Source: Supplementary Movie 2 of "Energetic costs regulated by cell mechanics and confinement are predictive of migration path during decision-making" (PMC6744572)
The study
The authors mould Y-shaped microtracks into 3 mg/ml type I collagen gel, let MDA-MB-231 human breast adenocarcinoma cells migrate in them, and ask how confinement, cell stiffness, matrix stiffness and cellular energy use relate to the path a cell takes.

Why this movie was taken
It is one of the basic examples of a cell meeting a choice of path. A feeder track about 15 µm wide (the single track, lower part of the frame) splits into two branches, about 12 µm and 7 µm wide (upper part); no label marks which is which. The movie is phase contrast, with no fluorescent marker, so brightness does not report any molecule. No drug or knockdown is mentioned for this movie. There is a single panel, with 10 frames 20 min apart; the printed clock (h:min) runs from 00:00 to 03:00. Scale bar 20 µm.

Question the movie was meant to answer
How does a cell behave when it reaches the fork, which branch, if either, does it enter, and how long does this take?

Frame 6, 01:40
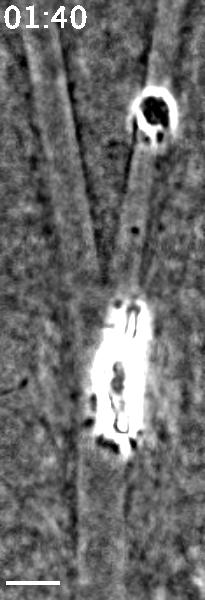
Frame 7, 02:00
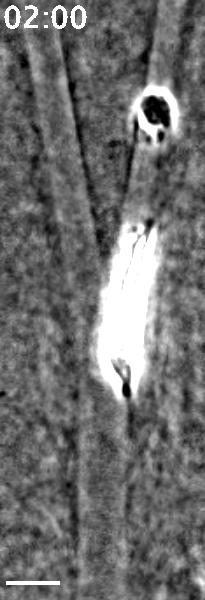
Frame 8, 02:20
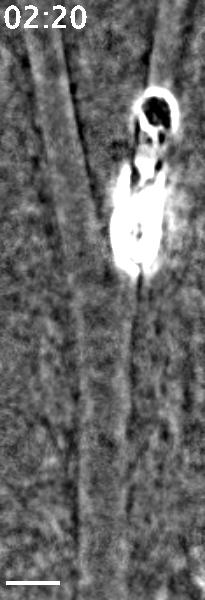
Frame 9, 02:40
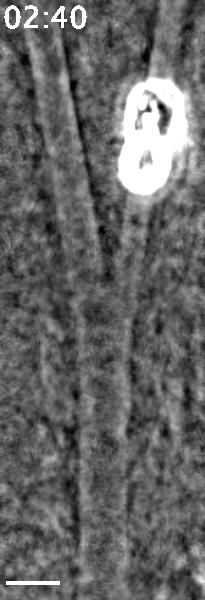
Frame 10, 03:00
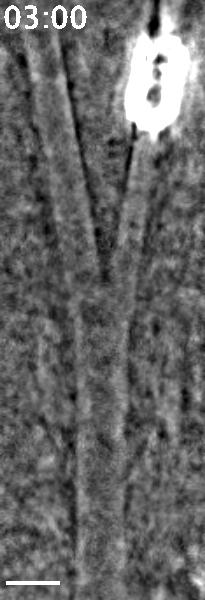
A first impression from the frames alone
The rounded body may stay in place while the cell passes over or around it. Seen: the body holds its position and dark texture for about 140 min, then loses that appearance when the cell arrives. At 03:00 the rear half of the merged outline still covers roughly the body's original site, while the front half and a new process lie beyond it. The apparent advance of the pair's rear between 02:40 and 03:00 could therefore be the cell's rear reaching the body's fixed lower edge, not movement of both. This offers a simpler reading than pushing: override of a stationary object inside a track of about 7 µm. Inference: wrapping, engulfment, pushing, or a live body that starts moving would look similar through merged halos.

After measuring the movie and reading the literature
Cell merges with a stationary body in track
In one movie a cancer cell in a narrow collagen track reaches a round body that had not moved for over two hours and merges with it in the image, and the last two frames cannot show whether it passes over the body, swallows it or carries it along.

The test that would decide this, watching the body after the cell has left, cannot be run, because the movie ends at 03:00. What follows rests on one event, with two informative frames.

A single MDA-MB-231 cell enters the narrower branch and meets a round body, about 17 by 20 µm including its bright ring. In all 8 frames to 02:20 the body moves no more than stage drift, and its mottled core is nearly identical (0.98-0.995 in the 4 frames tested). A dead or quiescent cell is likely, but no viability marker exists.

At 02:40 cell and body share one bright outline and most of the dark core is lost. At 03:00 the outline runs from y 12 to 140, its rear at the body's former lower edge, with a new process ahead. The first reader's observation is correct.

Whether the body stayed there is not shown. At 02:40 a dark patch like the core's right margin lies at the old place (0.77, best local shift). I first read this as the body still in place. A control run for this revision weakens that: the migrating cell alone reaches the score in 3 of 7 frames within an equal window, although only about 2% of small neighbourhoods on it do. At 03:00 no body texture is recovered at the site (0.13), one dark dot beneath the body is gone and another has faded, and the lower appendage is matched as well by ordinary cell rears. These go against a body left untouched, though a halo can hide a fixed object, as beside the track in Movie 1.

Carrying is no better shown. The upper lobe matches best when moved 48 px forward (0.51), and body templates score higher ahead than at the site (0.65 against 0.25), but not above lone-cell scores (0.68-0.87). I put override at 35%, pushing, carrying or engulfment at 40%, a live body that moves off at 20%, and artefact at 5%. How a cell would pass, by deforming itself or the wall, is untested.

None of the three other movies contains such an encounter. Fig. 1b of the paper shows the body but ends at 2:20; Figs. 3-5 and the supplement show no obstacles, and cells that interacted with or were blocked by others were excluded. The nearest paper opened describes walk-past on 1D lines between live cells. The original recording, planned for 12 h at 20-min intervals, could settle it.

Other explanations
(1) The cell pushes, carries or engulfs the body, about 40%. FOR: from frame 9 to 10 the upper lobe matches best moved 48 px forward (0.51), the lower lobe 63 px (0.72); dark spots lie ahead of the grey mark in frame 10; the dots beneath the body fade; at 03:00 body templates score higher 20-70 px ahead than at the site (right margin 0.65 against 0.25, core 0.45 against 0.13). AGAINST: those forward scores are below or equal to what the lone cell gives (0.68-0.87 and 0.39-0.68) and come from a larger search window; no intact core is seen ahead. (2) A live rounded cell respreads and moves, about 20%. FOR: a new leading process at 03:00. AGAINST: near-identical texture for 140 min; no viability dye, so quiescence is not excluded. (3) Artefact of display, drift or repeated frames, about 5%: drift is about 3 px or less and frames differ, but halo saturation limits every reading.

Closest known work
Nearest opened: PMC3773336 (passages): neural crest cells on 1D lines reverse, adhere or walk past one another. Same: a cell in a one-dimensional path meets another and need not turn back. Different: live motile cells on open lines, not an inert body in a collagen track. PMC5161303 (opened, passages): model of walk-past, sticking, reversal, chaining; no stationary obstacle in the passages read. PMC10729874 (opened, passages): collagen microtracks and the same cell line, interacting cells excluded. Not opened, abstracts only: PMC9376816 (nuclei bypass slender obstacles), PMC3409234 and PMC5505699 (engulfment and entosis). What is left as new is one unresolved encounter with an immobile body in a confined collagen track. Nine searches gave no exact match.

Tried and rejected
My earlier claim that the body had most likely not moved at 02:40: weakened, because the lone cell reaches the same template score in 3 of 7 frames. Body texture at 03:00: not recovered at the site, nor ahead above lone-cell level, though the same search finds the body at 0.94-0.995 in the frames tested before contact. Lower appendage as a landmark: first positive (0.71, best local shift), then rejected. A wider template (0.80 at site, 0.54 elsewhere) also contains the fixed wall, so it does not show the body. Rear coincidence: suggestive only, one frame. Area budget: suggestive only. The wall-based drift estimate failed in frames 8-9, so their dot values were dropped.

